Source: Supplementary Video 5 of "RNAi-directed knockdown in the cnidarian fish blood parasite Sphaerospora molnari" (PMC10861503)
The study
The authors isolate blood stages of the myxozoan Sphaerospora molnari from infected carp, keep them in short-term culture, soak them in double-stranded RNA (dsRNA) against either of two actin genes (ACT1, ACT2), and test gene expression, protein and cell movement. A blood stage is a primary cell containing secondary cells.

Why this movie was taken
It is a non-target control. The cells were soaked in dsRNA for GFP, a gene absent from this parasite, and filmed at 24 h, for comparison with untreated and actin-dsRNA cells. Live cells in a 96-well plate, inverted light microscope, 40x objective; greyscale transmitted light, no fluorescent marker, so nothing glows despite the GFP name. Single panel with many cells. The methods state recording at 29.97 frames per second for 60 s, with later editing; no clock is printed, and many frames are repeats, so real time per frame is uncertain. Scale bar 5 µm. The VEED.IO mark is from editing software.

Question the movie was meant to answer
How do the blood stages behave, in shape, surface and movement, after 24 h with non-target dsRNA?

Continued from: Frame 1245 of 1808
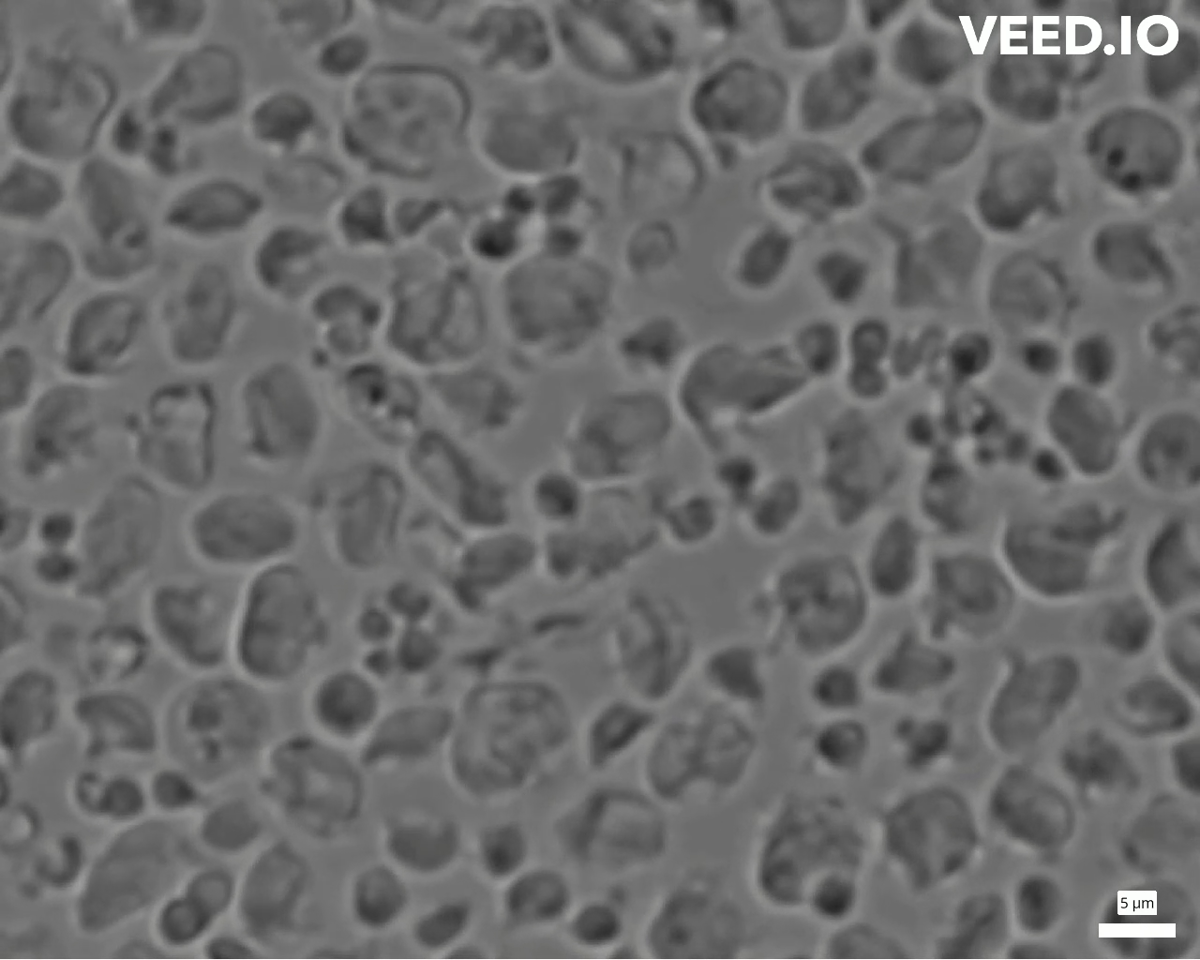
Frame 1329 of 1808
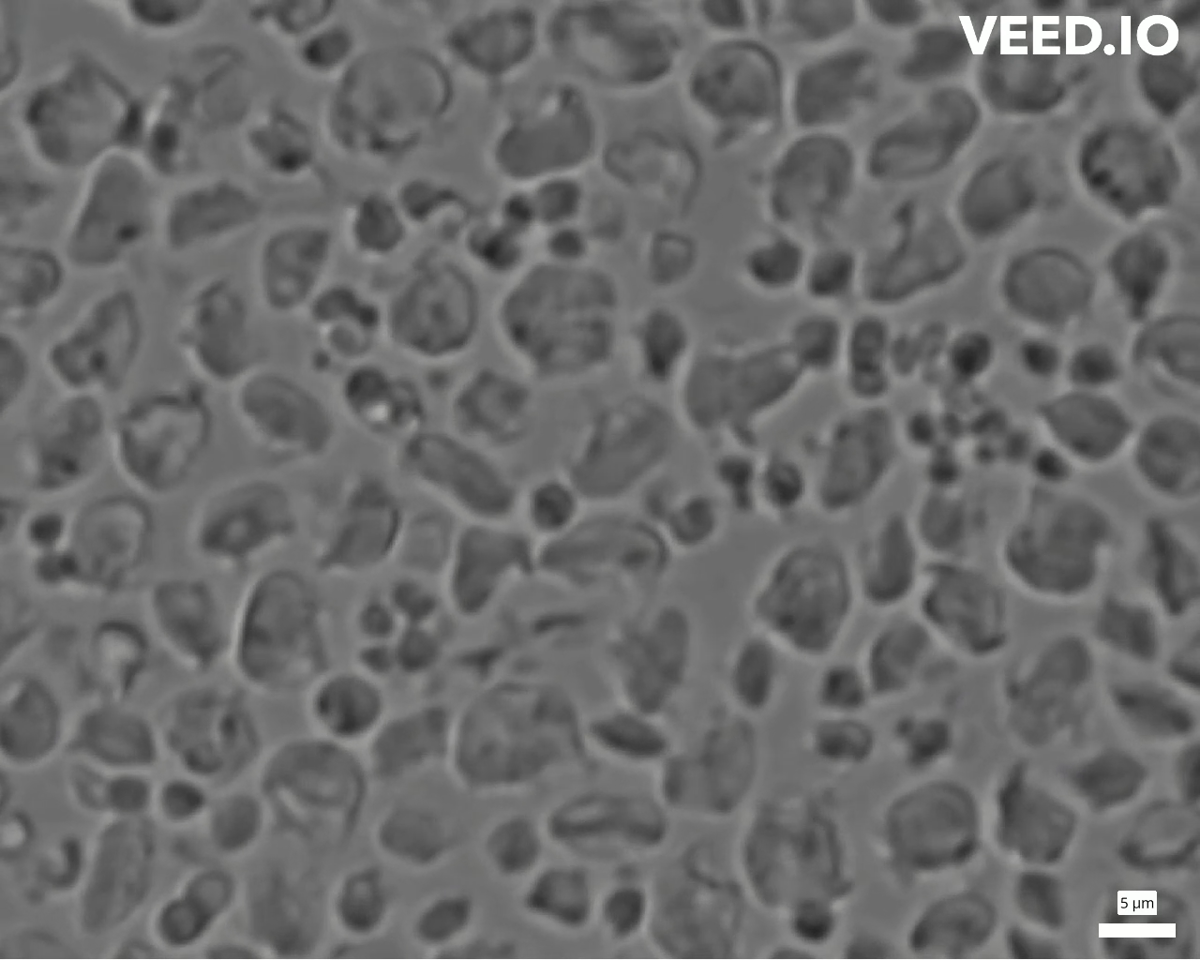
The blood stages seem to rock as well as roll, so their turning is reversible and cancels out rather than adding up to travel. Right of the tiny-body cluster, a smooth oval swings from oblique to crosswise by mid-interval, tilts back, then ends crosswise again with pointed ends. The clustered bodies beside it stay put, which argues against flow; shifting cortical folds probably drive the swing, although reshaping could mimic part of it. In the cell with granules, the one that had moved inward lies deepest early on and is back at the left rim by about a third of the interval; later several granules line the lower left side. This fits rolling back and bringing others into view, though transport inside the cell remains possible.

Above the cluster, a pale, ragged cell sharpens into an oval by mid-interval, then raises a stalk that lasts to the end, probably supported by actin. Its right-hand neighbour does the opposite, losing its flared edge and staying smooth for the second half. Farther right, a tailed cell becomes a spindle, then forms a downward stalk. Protrusion and smoothing thus remain independent between neighbours.

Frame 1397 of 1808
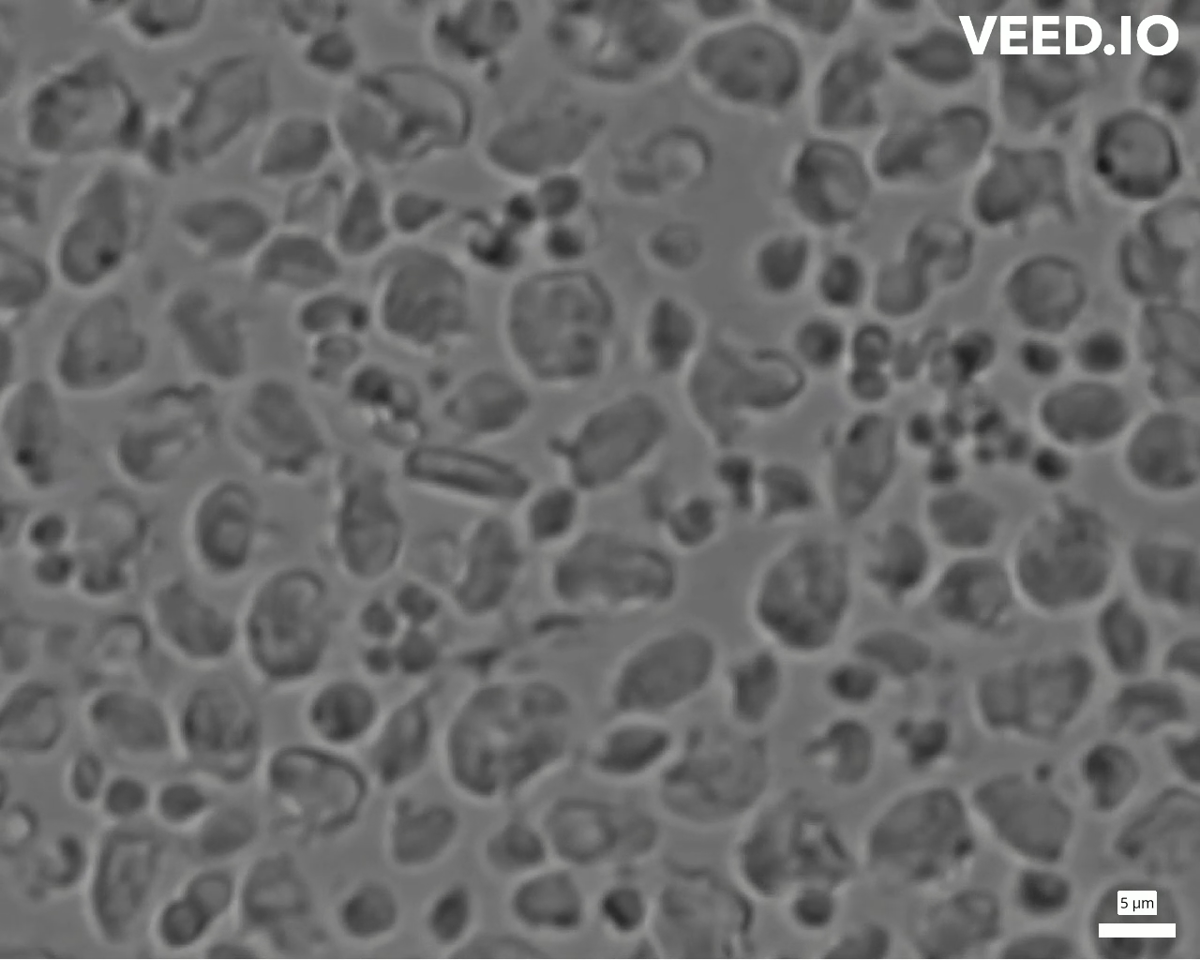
The primary cells continue to behave like thin, foldable bodies, and one just above the tiny-body cluster shows this clearly. It loses its stalk almost at once, spreads low, then forms a dome with a tail. Past mid-interval it becomes a narrow dark blade edging a paler sheet, probably a fold or rim seen edge-on. It reopens, then ends two-lobed with a waist. Earlier waists reversed without separation, so this one is not evidence of division. The rod left of centre likewise slims and ends with parallel dark edges, as if creased lengthwise.

Right of the cluster, the pointed oval rounds up early, stays compact through mid-interval, then reopens crosswise. It made a similar round trip before, which favours tilting or cortical contraction and relaxation over volume loss.

Neighbours again act independently: farther up, a tailed cell withdraws its stalk and rounds, while the smooth oval beside it tapers, recovers, and ends with ragged spikes. The granule cell stays round but shows fewer granules, probably because it turned.

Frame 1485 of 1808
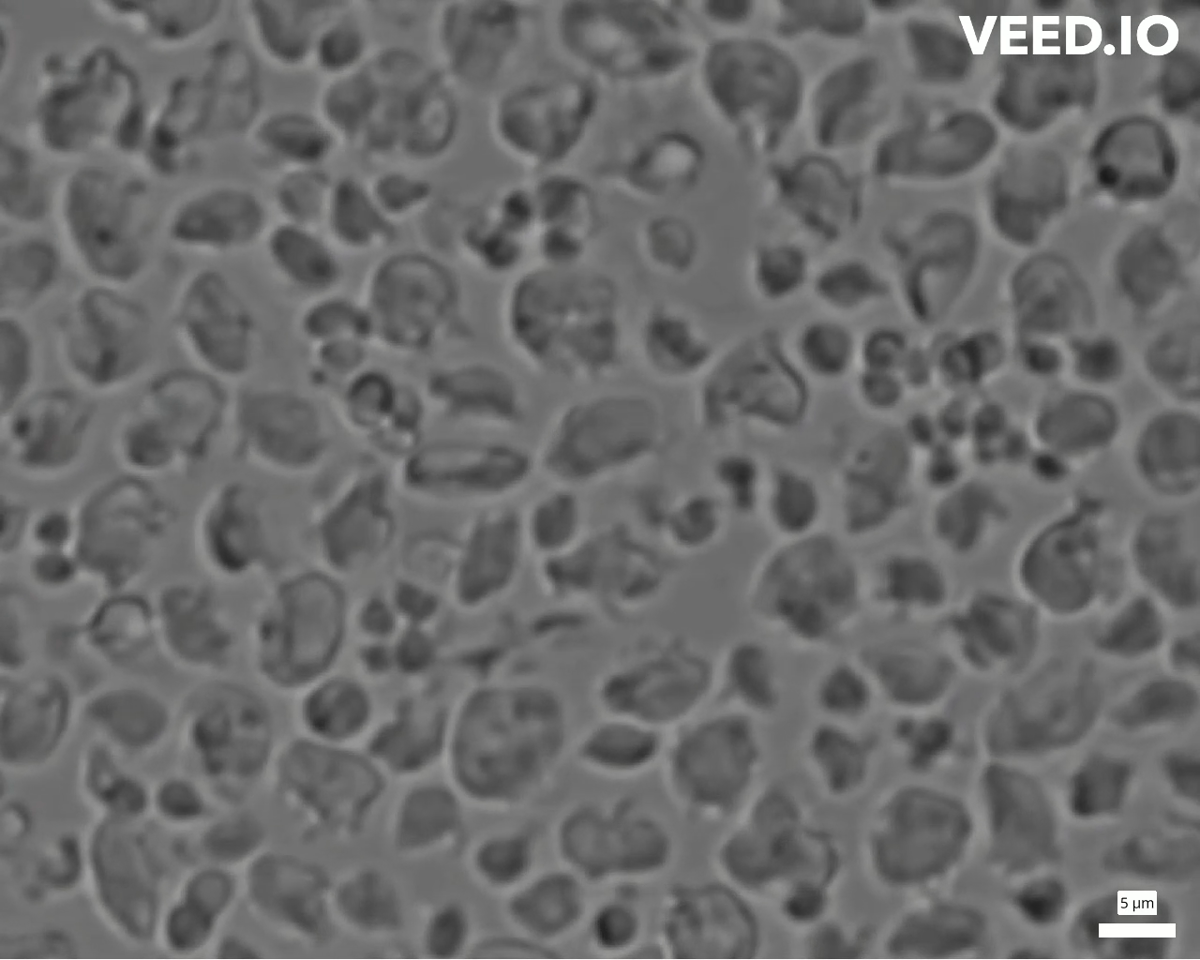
The primary cells keep channelling protrusion through one side of the cortex, while the form of the protrusion changes. Below and right of the tiny-body cluster, a large domed cell keeps its lower left smooth and frays on its upper side. It pulls into a smooth pear by mid-interval, frays again, then narrows into a stalk beside a dark, indented rim. Actin is probably being rebuilt within one patch as the nearby cortex contracts, although a fold rolling into view could make the rim.

The two-lobed cell above the cluster broadens into an oval without separating, then becomes an angular, hollow-sided form with a dark rim, confirming that its waist was not division. A large lumpy cell in the lower right similarly develops a waist, then ends broad and smooth. The creased rod left of centre partly reopens, as expected of a fold.

A small three-lobed body among these cells barely changes, so their movement is their own, not flow.

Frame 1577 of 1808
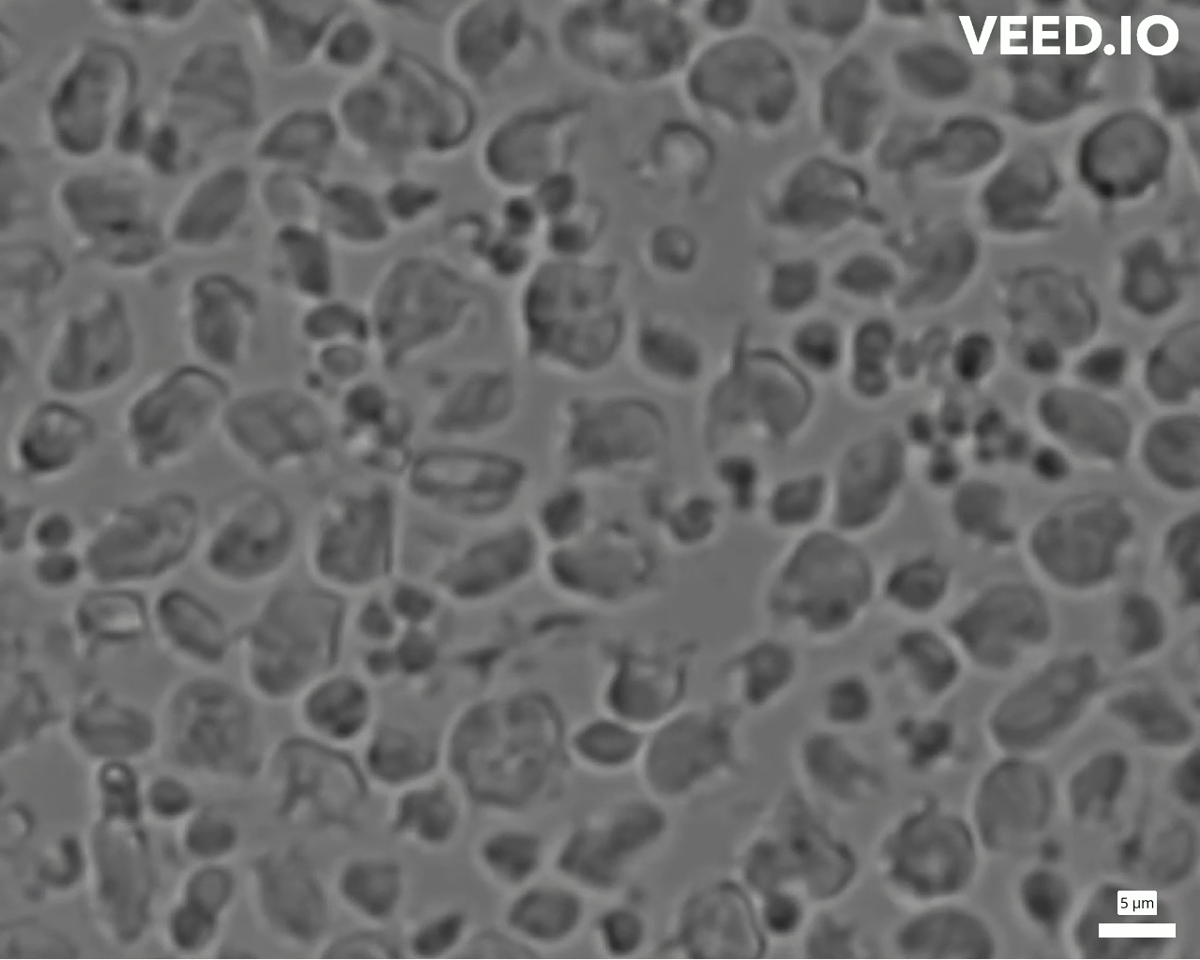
Some primary cells keep the same active side while the folds on it come and go. Below and right of the tiny-body cluster, the large cell quickly loses its stalk and dark rim, frays, draws up a pointed corner late on, then rounds with a ragged edge. Its lower left stays smooth throughout, as it has through many earlier cycles. Complete rolling should carry that smooth side away, so a persistent cortical patch probably keeps rebuilding its folds there.

Two other cells combine hollowing with protrusion. Near the lower centre, an oval deepens into a cup with two horns; left of the cluster, a dome ends with a thin, straight spike about 3 µm long. That spike grows to full length within the last dozen or so frames, roughly half a second at nominal speed, and runs into the dome's dark rim, so it is probably the edge of a thin surface fold seen side-on rather than a separate filament. Actin bundles, found earlier at the edges and within the folds of these cells (PMC5159882), could stiffen it.

Farther right, a broad, pale cell sharpens into a slim oval, while the creased rod left of centre opens and narrows again, consistent with reversible folding. The small three-lobed body again barely changes, so vigorous remodelling still produces little travel.

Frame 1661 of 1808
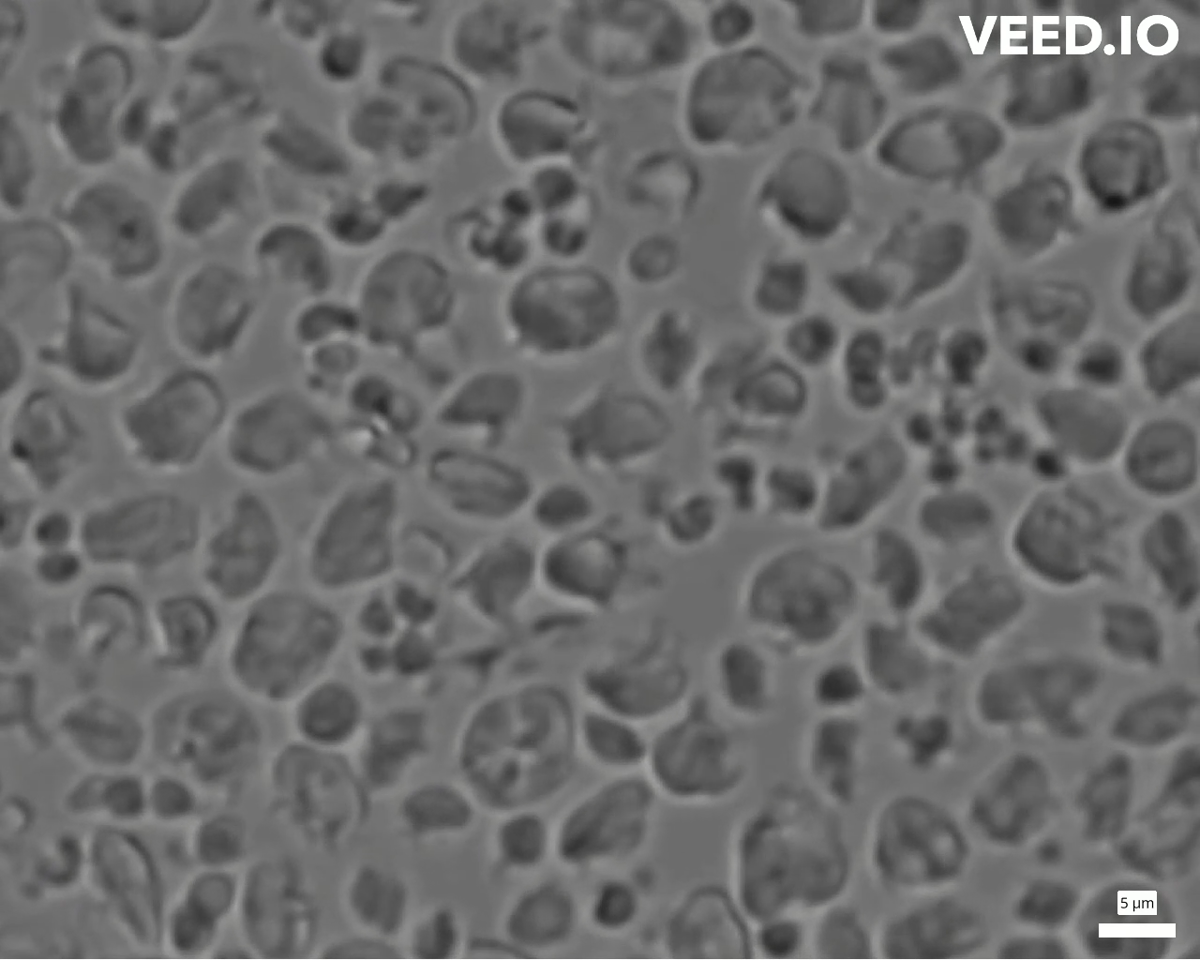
The primary cells still recover smooth outlines after strong protrusion, so their shape changes remain reversible this late in the recording. Left of the tiny-body cluster, the domed cell loses its spike early, flattens and frays below. It ends as a crisp oval contour beside a paler sheet, which could be an exposed secondary cell or a folded part of the body. The horned cup near the lower centre also rounds out, then finishes broad with ragged points on its upper side, suggesting renewed actin assembly there.

Stability and change also alternate within one cell. Below the cluster, a smooth, oblique rod holds its form for most of the interval, then hollows along its underside late, probably through local cortical contraction. The large cell nearer the cluster keeps its left side smooth while the right repeatedly frays, supporting a persistent active patch.

The lower-centre cell briefly becomes angular, then rounds up with clearer internal compartments, probably secondary cells, revealed by turning or a focus shift.

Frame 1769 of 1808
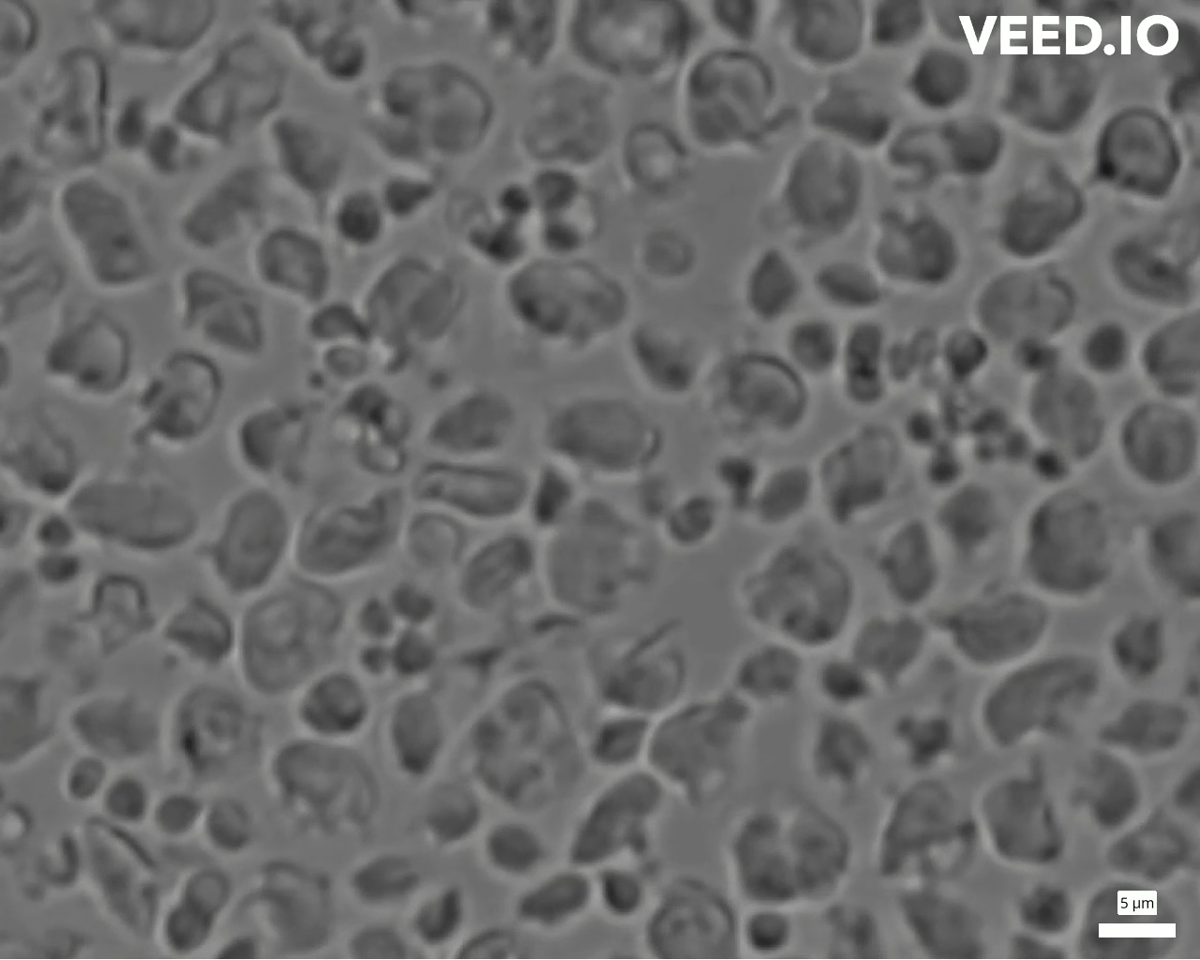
The blood stages are still building and dismantling projections near the end of the recording. Above the tiny-body cluster, an oblique oval shortens into a compact body, hollows into a cup with horns by mid-interval, and bears several short spikes before they largely retract. Actin assembly at several cortical sites, alongside local contraction, probably drives this sequence.

The large cell below and right of the cluster loses its fraying and ends as a nearly smooth oval, so its persistent active patch can fall quiet. Beside the cluster, another oval swings upright, tilts back, and swings upright again while the clustered bodies stay put, which again fits reversible rocking rather than flow.

In the granule cell, the dark granules shift from the lower rim toward the lower left, where a short point forms late; turning or transport within the cell could explain the shift. Vigorous motility therefore persists after GFP dsRNA, with little net travel.

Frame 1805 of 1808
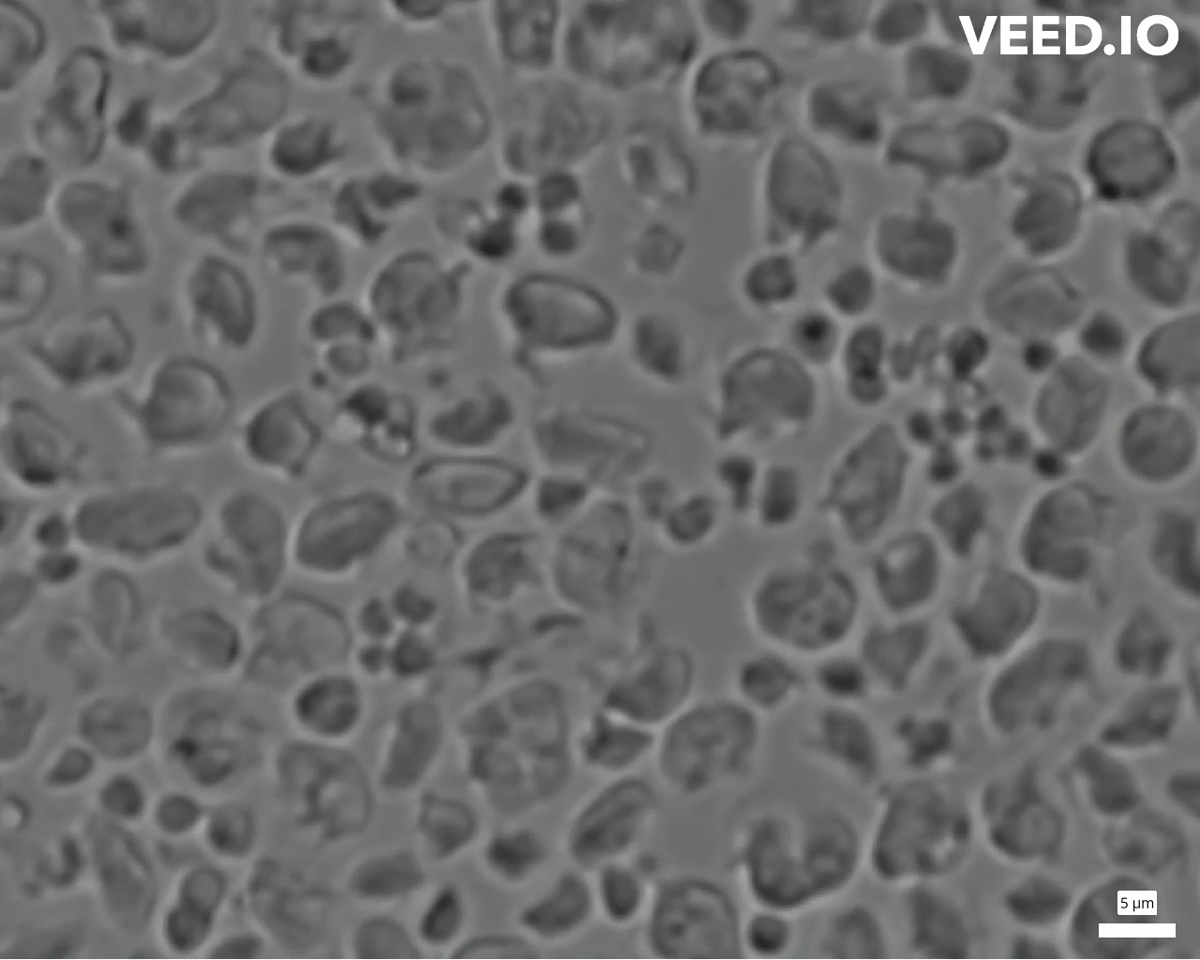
The large blood stage below and right of the tiny-body cluster restarts protrusion on the side that had just fallen quiet. Its right edge frays again early and stays ragged while its left remains smooth, so the site probably keeps its ability to rebuild actin after a pause.

Above the cluster, the cell with horns keeps them early on, turns angular, then ends as a broad body with one stub. Its left neighbour frays at its lower end and keeps a short tail there. Farther up, a pale curl and an adjoining dark lobe straighten into one elongated outline, probably a single cell unfolding, though overlapping cells could look similar. The granule cell withdraws its point and rounds up.

The clustered bodies again barely move. Blood stages thus stay vigorously and reversibly motile to the end after 24 h with GFP dsRNA, with little net travel; whether they match untreated cells needs that comparison.

